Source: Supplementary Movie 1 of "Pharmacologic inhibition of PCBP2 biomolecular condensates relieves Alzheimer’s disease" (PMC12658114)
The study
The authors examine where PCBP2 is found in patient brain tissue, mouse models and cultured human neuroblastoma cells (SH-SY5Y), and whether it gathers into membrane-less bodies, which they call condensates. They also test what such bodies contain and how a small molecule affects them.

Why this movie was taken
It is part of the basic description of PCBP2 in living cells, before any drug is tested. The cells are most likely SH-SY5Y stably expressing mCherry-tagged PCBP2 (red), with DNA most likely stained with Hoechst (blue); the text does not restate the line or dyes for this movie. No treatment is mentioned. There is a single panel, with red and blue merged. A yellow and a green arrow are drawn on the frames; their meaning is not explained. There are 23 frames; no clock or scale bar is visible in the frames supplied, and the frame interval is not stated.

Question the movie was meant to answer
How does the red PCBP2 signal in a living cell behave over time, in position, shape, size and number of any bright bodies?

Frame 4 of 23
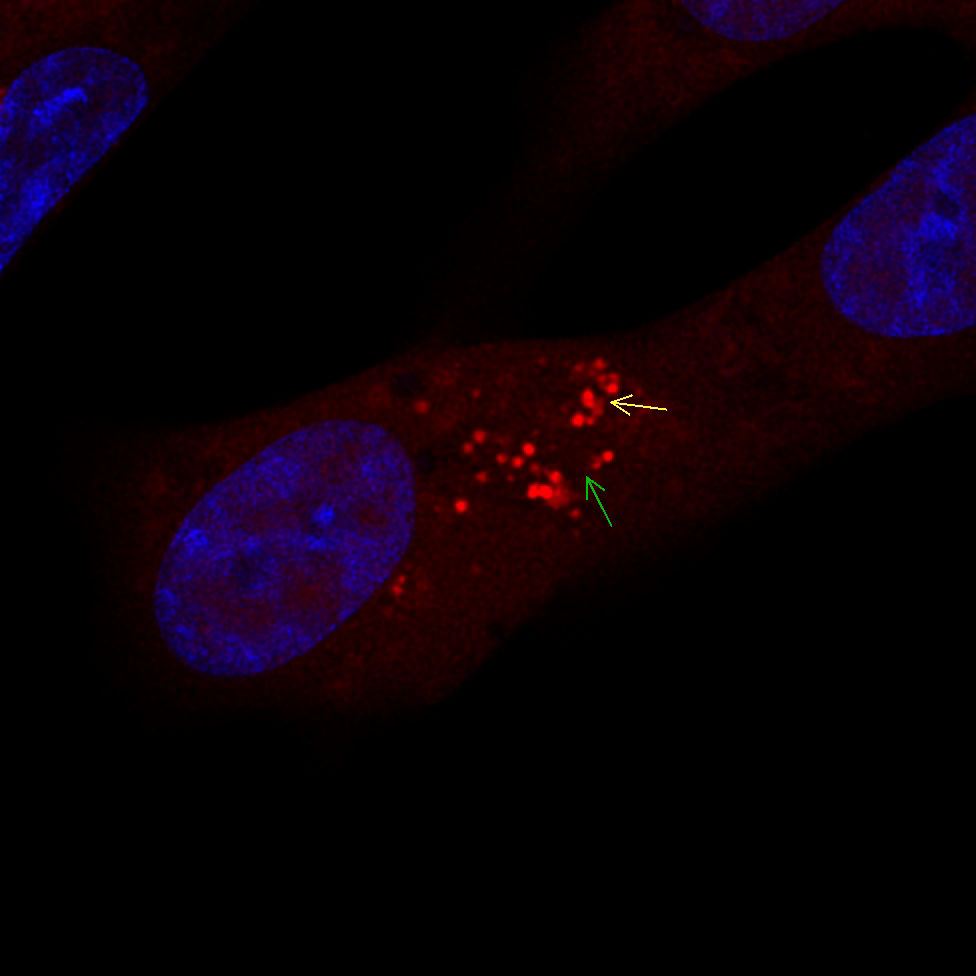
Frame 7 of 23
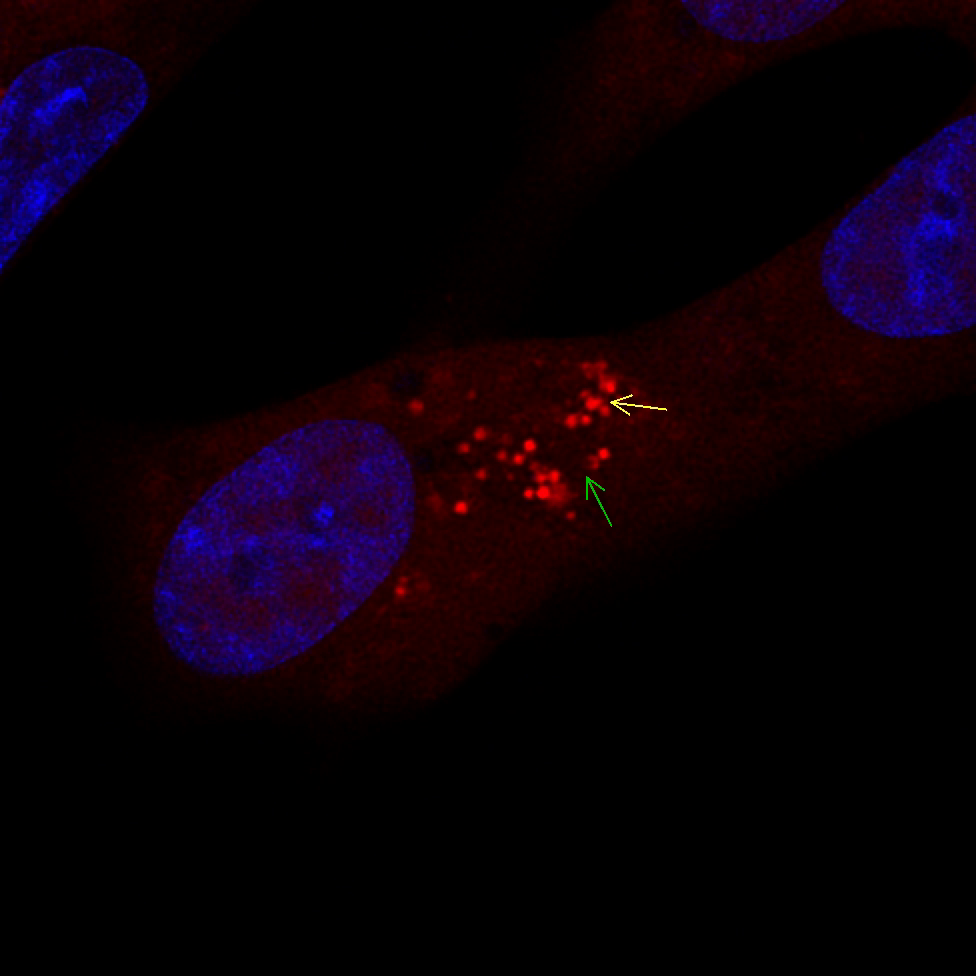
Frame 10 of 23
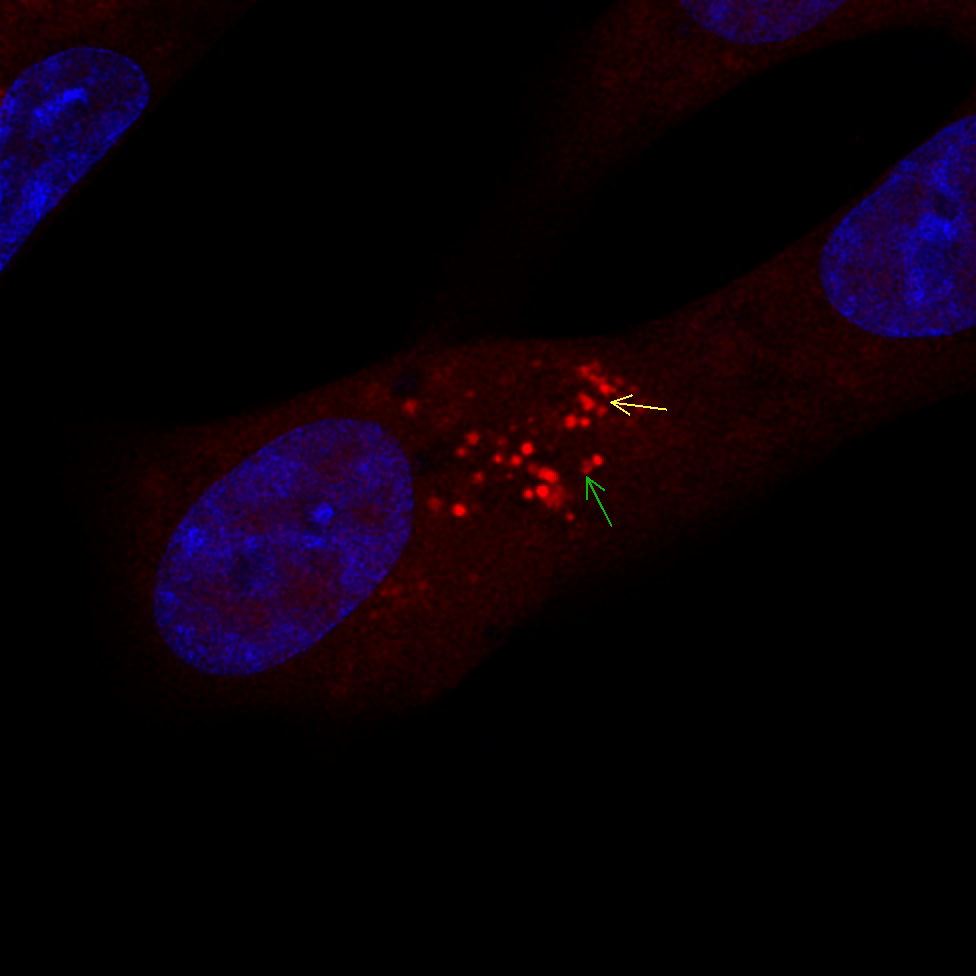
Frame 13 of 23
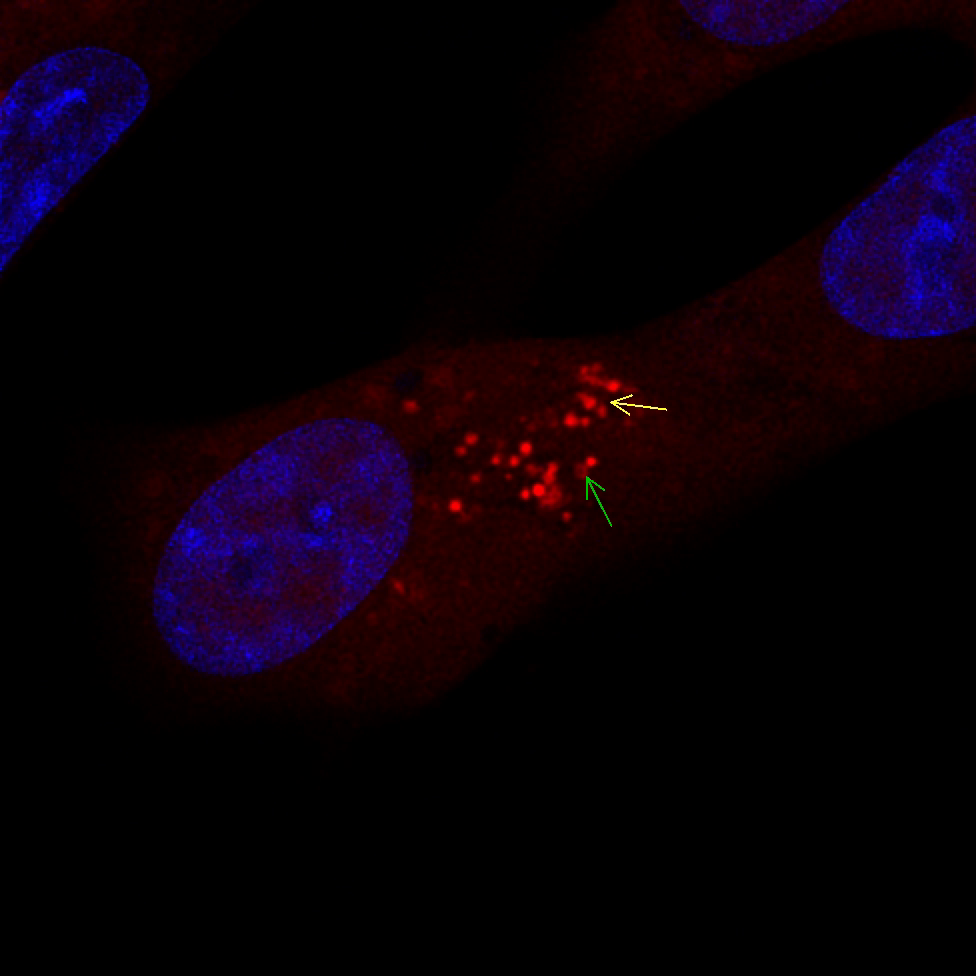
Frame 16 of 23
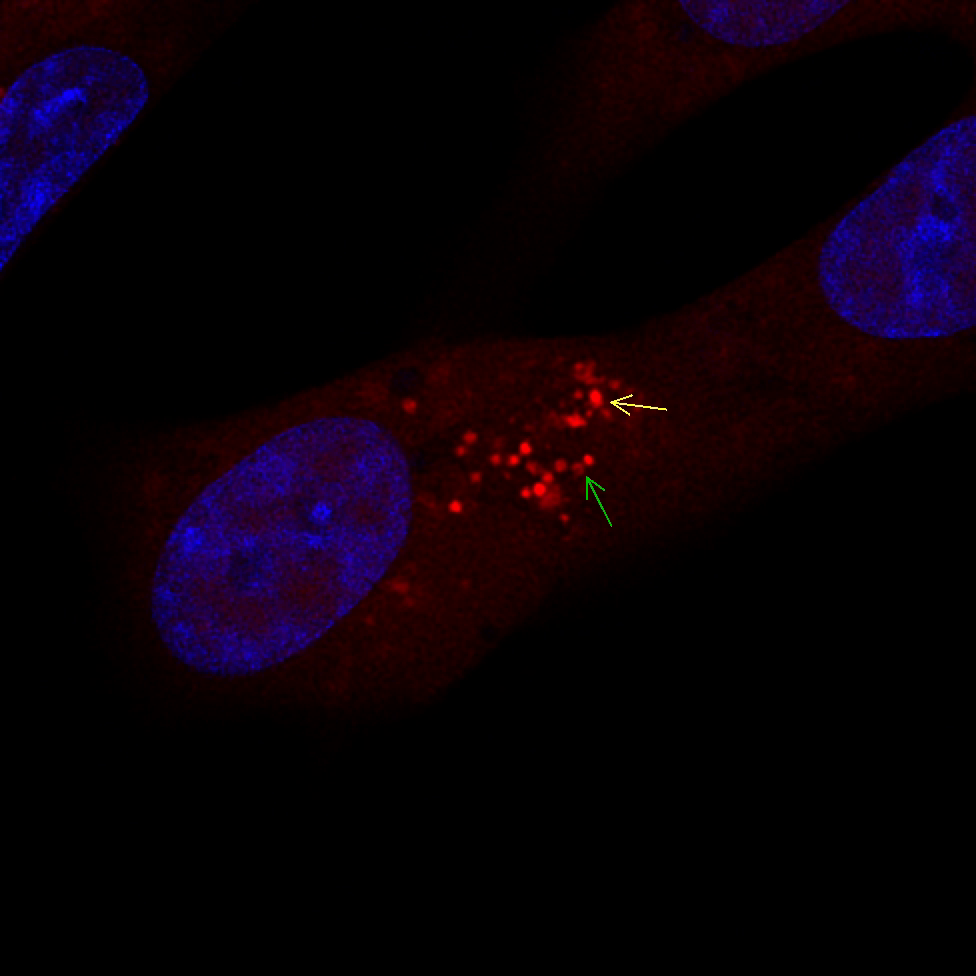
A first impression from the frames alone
Contacts give compact single spots for a frame or two and then reopen, with no visible coarsening. Seen: near-fusions at the yellow arrow (6, 16-17), central cluster (11) and green arrow (20) each reopen into separate bodies. At the end the cluster still holds many small bodies and no clearly enlarged fused one. Established: liquid droplets that touch normally fuse, relax and stay fused unless a surface layer, high viscosity, tethering or a membrane stops them. Inference: the bodies may behave as non-coalescing or sticky particles, surface-stabilised condensates or membrane-bound organelles. Overlap in depth could explain every single case.

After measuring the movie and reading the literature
Apparent droplet fusions come apart again
In the one movie said to show PCBP2 droplets fusing, all four places where spots seem to merge come apart again, and in the two of four that could be followed, one spot appears to travel past another rather than fuse with it.

The authors cite this movie as evidence that PCBP2 condensates fuse in living cells. In this one cell, 4 of 4 places where bodies appear to merge come apart again. The number of bodies does not fall: 38.0 +/- 2.0 per frame with no trend. Fusing pairs artificially shows that a net loss of about four would stand out, one or two would not.

Several needed tests cannot be run. There is one focal plane, no frame interval, no organelle marker and no half-bleach, so neither touching nor a surface barrier can be established.

Two of the four events can be followed. At the green arrow a broad body comes from the left, overlaps a narrower stationary one in frame 20 and appears on its far side, with an 18 degree turn over 68 px; the stationary body keeps its place and width. At the yellow arrow a body crosses another and leaves within 0.3-4 degrees of its incoming line. Bodies that merged and split would have no reason to resume the incoming heading, so passage at another depth or alongside is the simplest reading (about 0.55). The other two events are too crowded.

Some measurements point the other way. After the green encounter the stationary body is about 16% dimmer and the mover about 15% brighter, with their sum flat, as partial exchange would give; the yellow mover is about 14% dimmer. Clipped pixels, focus and the mover's broadening can also explain this. I therefore do not exclude brief contact or fusion followed by fission.

The reader's explanations remain open. One doublet holds 13.9 px spacing for 18 frames, but a dip between its peaks allows a gap. Purified droplets at 24 h form an incompletely merged group. A purely lysosomal identity is disfavoured by FRAP recovery and loss in hexanediol, although these two assays do not prove liquid phase separation (PMC9758202). Movie 2 cannot test the point: drug present, 1-min frames, cluster counts unstable.

The doubt is already on record: a reviewer wrote that the video does not support fusion and fission, and the authors replied with FRAP. Moving RNA granules (PMC6890474), granule fission at ER crossings (PMC10088059) and non-coarsening condensates (PMC8758715) are known. What is left as new is modest: in this cell the movie shows no lasting fusion at the named sites, and 2 of 4 look more like passage. Fast z-stacks with a lysosome marker would decide.

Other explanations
1) NON-COALESCING OR STICKY CONDENSATES (surface layer, viscosity, tether), about 0.2 as main cause of the reopenings. For: 1 doublet stays spaced for 18 frames; purified droplets are an incompletely merged group at 24 h (Supp. Fig. 2a). Against: contact in depth never shown; valley allows a gap; passage needs no surface barrier.
2) TRUE FUSION OR PARTIAL EXCHANGE, THEN FISSION, about 0.2. For: G -16%, M +15%, sum flat; authors' earlier reading; granule fission is known elsewhere (PMC10088059). Against: heading kept, G keeps its width, no net loss of bodies.
3) FOCUS, DRIFT OR SPLICE ARTEFACT, about 0.05. Drift and splicing excluded; focus change of single bodies not excluded.
Separate question, identity and carrier (compatible with any of the above, untested): MEMBRANE-BOUND ORGANELLE holding red tag, about 0.15. For: perinuclear, motile, small; red tags can be cleaved and build up in lysosomes (PMC3931630, PMC10085801, abstracts only); no lysosome marker in the text searched. Against: FRAP recovery in the stable line, loss in hexanediol, tag-only cell without large puncta (Fig. 1g), IDR deletion reported to prevent bodies; the FRAP bodies are isolated and round and may be another class. CONDENSATE RIDING ON AN ORGANELLE OR MOTOR: about 0.3 for the runs.

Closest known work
NEAREST: PMC12658114 review file (opened): same movie, a reviewer disputes fusion/fission. Left as new: only the tracking of 2 of 4 events and the spot count.
PMC6890474 (opened at passages): mCherry-G3BP1 RNA granules co-traffic with lysosomes on microtubules. Same: moving RNA-protein bodies. Differs: protein, heat shock, organelle markers.
PMC10088059 (opened at passages): P-bodies and stress granules divide at ER crossings; fission reported as rare. Same: splitting of granules in live cells. Differs: ER imaged, no pass-by reading.
PMC8758715 (opened, commentary): MEG-3 clusters stop P-granule coarsening. Same: many small bodies that do not coarsen. Differs: surface layer shown there.
PMC7946874 (opened at passages): Hes.a/Gro droplets with limited fusion because of DNA. Differs: nuclear, DNA scaffold.
PMC9758202 (opened at passages): hexanediol and classical FRAP do not distinguish LLPS from clustered binding.
PMC3931630, PMC10085801: search abstracts only.

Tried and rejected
Drift, duplicate frames, splice: excluded. Summed flux as a test of fusion versus overlap: both predict about the same sum, and clipping spoils it. Spot count as proof of no fusion: the control shows about four or more net losses are needed, and bodies entering focus could hide more. Doublet as proof of contact: rejected, valley allows a gap. Central f9-11 as a third passage: identities not resolvable. Movie 2 large bodies with small neighbours: identities change between 1-min frames, not scored. Width fit of the lower-left body: window misplaced, discarded.

